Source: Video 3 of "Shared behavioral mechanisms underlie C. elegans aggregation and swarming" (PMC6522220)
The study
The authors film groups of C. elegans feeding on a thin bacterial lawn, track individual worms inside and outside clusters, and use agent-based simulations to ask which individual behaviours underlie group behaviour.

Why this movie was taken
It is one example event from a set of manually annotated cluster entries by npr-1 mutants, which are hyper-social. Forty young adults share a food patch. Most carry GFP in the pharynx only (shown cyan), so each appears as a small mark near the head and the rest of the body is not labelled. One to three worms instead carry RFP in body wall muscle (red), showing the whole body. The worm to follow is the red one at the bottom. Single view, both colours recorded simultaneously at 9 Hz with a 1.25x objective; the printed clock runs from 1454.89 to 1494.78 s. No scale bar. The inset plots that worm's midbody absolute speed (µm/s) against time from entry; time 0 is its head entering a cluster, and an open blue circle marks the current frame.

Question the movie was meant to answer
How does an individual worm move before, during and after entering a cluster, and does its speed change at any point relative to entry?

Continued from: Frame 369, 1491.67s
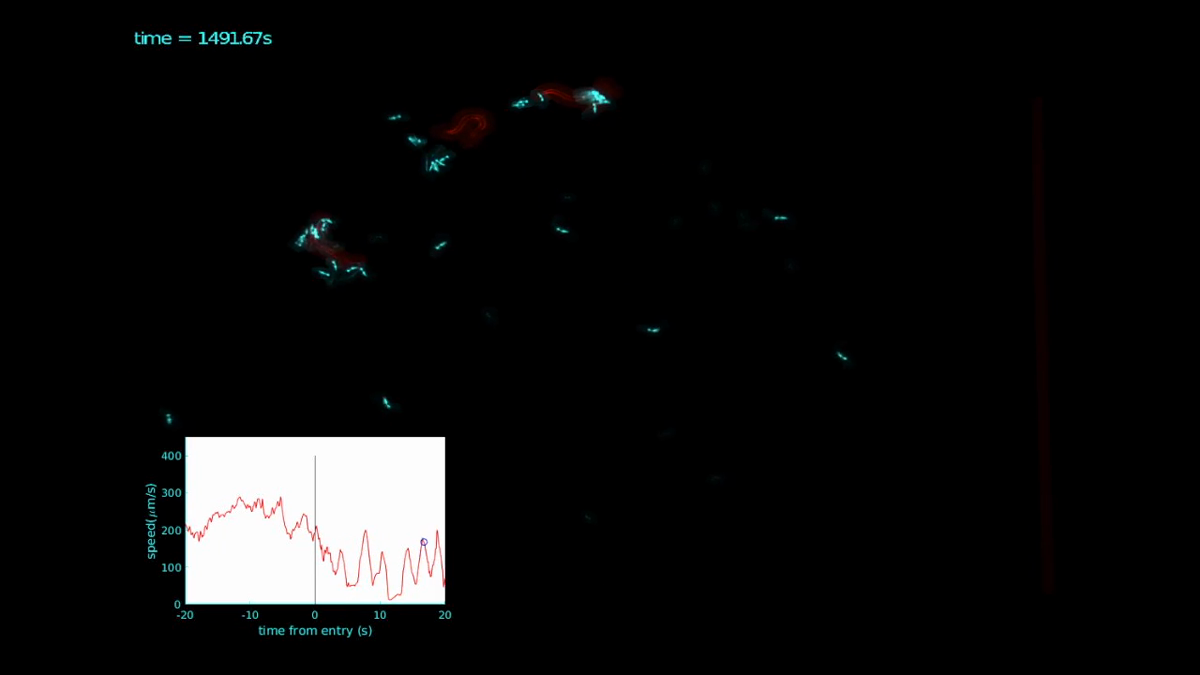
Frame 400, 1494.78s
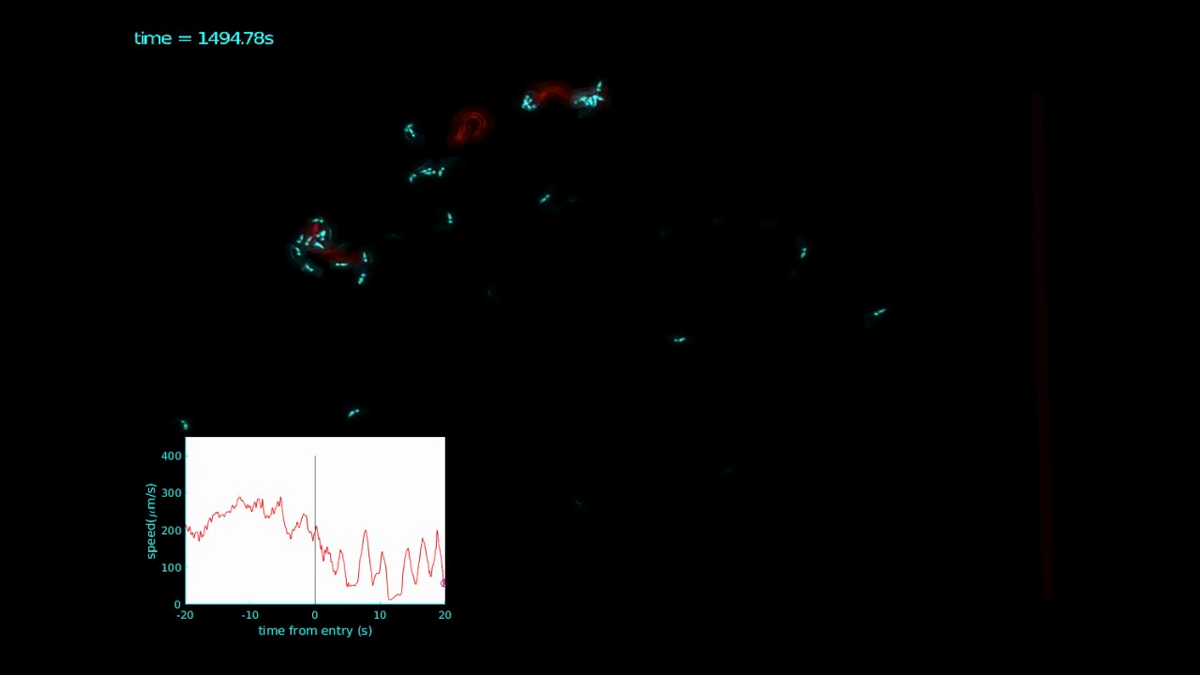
The tracked worm is still alternating bursts with slow phases inside the group, with no lasting stop or exit by 19.9 s after entry. Midbody speed falls from about 170 to 75 µm/s, peaks near 200, then drops to about 55. Its anterior bends among the upper pharynges while its rear stays near the lower ones, so the bursts yield little net travel. Intermittent motor drive with direction changes probably explains this, though overlapping bodies hide direction and pushing remains possible. Over the whole event, cruising at about 180–290 µm/s gives way to sustained but fluctuating slowing around head entry.

The upper heads spread into a loose ring around its anterior. The solitary head passing outside keeps roaming and ends slightly farther off, at about 1.3 body lengths from the nearest member, so being close to a group does not oblige a worm to enter.

The GFP head that left the curled RFP worm's group stops moving away and turns back, covering about half a body length toward the groups without rejoining by the end. That RFP worm tightens into a near loop apart from the nearest pharynges, whose compact pack stretches into a chain. Roaming continues outside, again favouring local slowing, but one entry cannot separate oxygen, touch and drag.

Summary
*npr-1* worms roam fast on food, driven by waves of body wall muscle contraction, and gather when arriving animals slow, turn back or stay. In other work, 21% oxygen keeps them moving fast through URX and RMG neurons, and they move slowly in 7% oxygen (PMC4440410). The tracked worm crawls toward a group already present, at about 200 µm/s at 1455 s and up to 290 µm/s by about 1463 s, with an undulation near 0.4 Hz. It drops to about 175 by 1471 s, recovers to 240 near 1473 s, and puts its head into the group at about 1475 s without stopping. Speed then falls to about 50 µm/s by 1480 s as the body threads between neighbours. From 1481 to 1495 s, bursts of 140–200 µm/s alternate with slow phases (minimum about 15). The first bursts carry it forward; at least one later burst is probably a reversal, so net travel is small. Meanwhile groups change shape, members shuffle, and one worm leaves another group after first going out and coming back. Most solitary worms keep roaming, so slowing is largely local; lower oxygen, touch and drag remain possible causes.

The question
Partly answered. For this one worm, speed clearly changes around entry: forward cruising at about 180–290 µm/s before (1454.89–1468.11 s), then lower, fluctuating speed inside (1476.00–1494.78 s). The first large drop ends at 1471.11 s, 3.7 s before head entry, with the head still two-thirds of a body length from the nearest visible group head, but the rebound by 1472.89 s means it is not yet a lasting switch. The sustained decline comes at and after entry (1475.00–1480.67 s). Whether slowing truly begins before contact is unclear, because unlabelled bodies hide the group's edge and another worm was passing. Absolute speed also hides reversals. One event cannot show what is typical or what causes it.

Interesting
1. Bursts inside the group peak about 2–4 s apart, some close to the earlier 2.5 s crawling cycle. They could be alternating forward and backward runs, or intermittent drive. Moderately sure of the pattern, unsure of the cause. Test: measure signed speed with calcium imaging of AVA (reversal) and AVB (forward) neurons.

2. The worm slows from about 290 to 175 µm/s while its crawling wave continues, before annotated entry and just as a lone worm's head overlaps its midbody. It may sense the group ahead of time, or this may be a passing encounter or chance. In the authors' example of a cluster exit, a worm already outside also drops briefly, to about 85 µm/s, while a lone GFP head overlaps it, so a large transient drop does not need a group. Low confidence. Test: label all bodies, align many entries and lone encounters to first contact, and compare oxygen-sensing (*gcy-35*) and touch-defective (*mec-4*) mutants in the *npr-1* background.

3. At another group, one head crosses the edge, returns by 1480.67 s, then leaves from the other side and is in open lawn by 1486.67 s; by 1494.78 s it has turned back toward the groups. Turning back could retain members, but here the first return only delayed the exit. Fairly sure it is one animal, unsure of the rule. Test: compare reversal rates at edges with and without uniform low oxygen.

